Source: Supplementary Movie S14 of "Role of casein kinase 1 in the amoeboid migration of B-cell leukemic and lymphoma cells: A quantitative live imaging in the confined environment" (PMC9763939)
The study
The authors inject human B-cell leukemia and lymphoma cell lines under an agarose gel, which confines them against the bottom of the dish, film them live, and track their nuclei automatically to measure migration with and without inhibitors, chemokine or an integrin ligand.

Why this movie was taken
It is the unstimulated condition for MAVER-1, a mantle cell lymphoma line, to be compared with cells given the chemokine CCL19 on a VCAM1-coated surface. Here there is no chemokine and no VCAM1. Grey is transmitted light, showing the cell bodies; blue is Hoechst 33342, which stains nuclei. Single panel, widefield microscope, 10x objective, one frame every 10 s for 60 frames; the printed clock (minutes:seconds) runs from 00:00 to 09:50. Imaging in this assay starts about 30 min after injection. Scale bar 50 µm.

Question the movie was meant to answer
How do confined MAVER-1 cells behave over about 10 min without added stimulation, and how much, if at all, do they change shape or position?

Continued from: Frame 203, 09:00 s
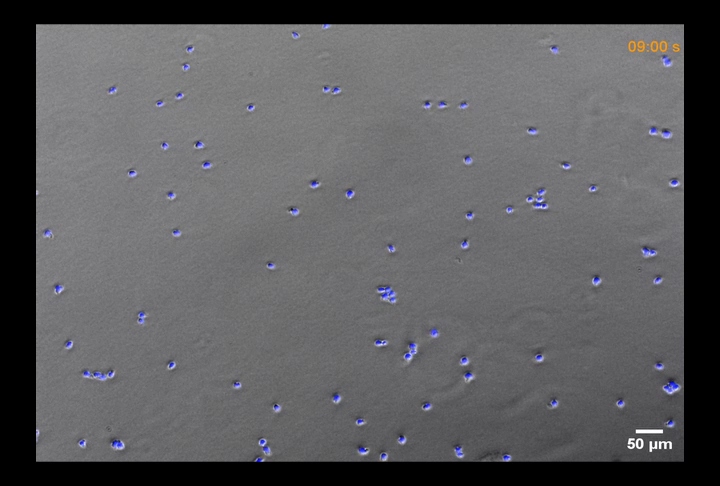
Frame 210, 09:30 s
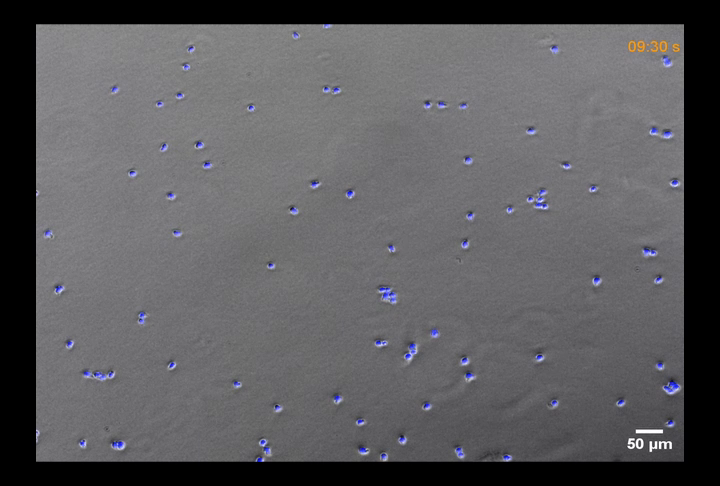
The MAVER-1 cells keep changing shape in short, reversible bouts, still without sustained travel. The knobbed cell up and left of the central cluster loses most of its leftward extension by 09:30: its Hoechst-stained nucleus first spreads toward the knob, then becomes compact. That fits a bleb or short extension being retracted or refilled by the cell body, though tilting is possible. It did not lead to a step.

The upper-right cell that had flattened sideways becomes more compact and moves about 3 µm leftward. In the upper left, one outlying oval shortens and shifts about 3–4 µm rightward, while another single cell slants and moves about 4 µm down and to the left. Shared drift over the interval is only about 0.7 µm, so these opposing moves must be each cell's own.

The lower-left touching pair loosens enough for two nuclei to be distinguished again, so its compaction was reversible. The middle cell of the row of three advances another 1–2 µm toward its left neighbour and then slows. The central cluster stays intact.

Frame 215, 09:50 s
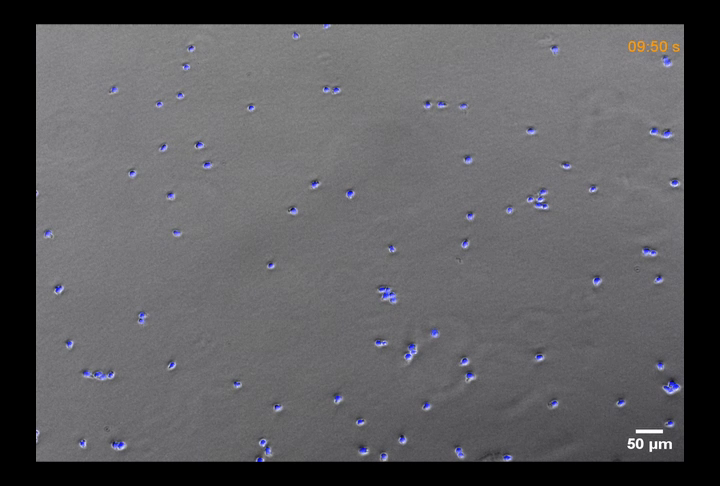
The MAVER-1 cells end the movie much as they began, mostly flexing in place. The outlying oval in the upper left, which had shortened and shifted rightward, lengthens again and moves back about 1 µm, so that move is perhaps beginning to reverse. The rightmost of the three single cells up and left of the central cluster keeps its compact outline. Its upper-left neighbour goes from a sideways oval to a more slanted shape, nearly in place. The middle cell of the row of three edges another micrometre toward its left neighbour, ending about 11 µm from where it started. The lower-left touching pair shows its two nuclei more clearly, and the central cluster stays intact.

Over almost 10 min, repeated extension and retraction suggest an active actomyosin cortex, but the typical nucleus ends only about 2 µm from its starting place and none moves a full cell length. Short crawls and creeps of 7–11 µm occur in a few cells, then stop or reverse. Without CCL19 and VCAM1, short-lived polarity, weak traction or both could explain this; only the stimulated comparison can test whether those cues are what is missing.

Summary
Confined between agarose and the dish, most MAVER-1 cells flex in place rather than travel. They start mostly compact at 00:00, with the Hoechst-stained nucleus filling much of each cell. Within about a minute single cells round up or lengthen (around 00:10–01:10), and opposite changes beside stable neighbours continue to 09:50. A few cells also make short moves. One right of the lower-left row crawls almost 10 µm by 02:10 and stops; one near the top right creeps 7–8 µm downward by 03:20 and is back by about 05:00. Shape changes reverse too: one cell's leftward stretch at 03:30 is undone by about 05:30, and a nucleus-poor knob extends leftward by 09:00 and shrinks by 09:30. The nucleus usually follows the outline. The central cluster keeps its contacts throughout, while smaller groups loosen, stretch and tighten.

In confined lymphocytes generally, actin-driven protrusions or blebs advance the front, myosin II contracts the cortex and rear, and friction or adhesion gives traction. Here the motor activity is probably present but polarity is brief, grip is weak, or both. Cell rotation or tilting could mimic some changes, and neither actin nor myosin was labelled.

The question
Without added stimulation, the MAVER-1 cells repeatedly change shape but barely change position. Of 69 nuclei or touching groups followed from start to end, the median net displacement is about 2 µm after removing shared drift of about 1 µm or less. Seven end more than 5 µm away and only one more than 10 µm: the middle cell of the row of three, about 11 µm nearer its left neighbour. The cell right of the lower-left row ends almost 10 µm away, and one at the far left edge drifts 7–8 µm left, slowly. The fastest runs reach about 4–5 µm/min for some two minutes, and none covers a full cell length.

The movie answers clearly for displacement, but partly for shape, because 10x cannot separate blebbing, protrusion and rotation. Followed the same way, the companion movie with VCAM1 and CCL19 has about one in five of 123 nuclei or groups ending more than 10 µm away, some by several cell lengths, although many there also stay put. That fits missing cues, but one movie each cannot separate chemokine from integrin ligand.

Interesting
First, one upper-left cell became upright about three times (around 02:00, 04:50 and 07:10) and lost that axis each time. Local anchoring or a lasting internal polarity cue could favour it. Confidence is low, as the cell may simply rotate. Imaging F-actin, myosin II and the centrosome at high magnification would test this.

Second, the middle cell of the row of three shuttles: almost 9 µm toward its left neighbour by 05:20, back by more than 6 µm by 07:40, then about 9 µm forward again by 09:50, while both neighbours stay put. Contact, a thin tether or a local cue could bias it, or it could be chance. The shifts are fairly certain; attraction is a guess. Tracking many spaced pairs, with and without CCR7 blockade, would help.

Third, cells in the central cluster stay together, the group of three to its lower right stretches from about 30 to 39 µm between 03:00 and 05:00 without breaking, and the lower-left touching pair compacts and loosens, suggesting durable but flexible contacts. Persistence is clear; true adhesion is less certain, since confinement could hold them. Labelling adhesion molecules and blocking them, or applying gentle flow after removing the gel, would distinguish these.

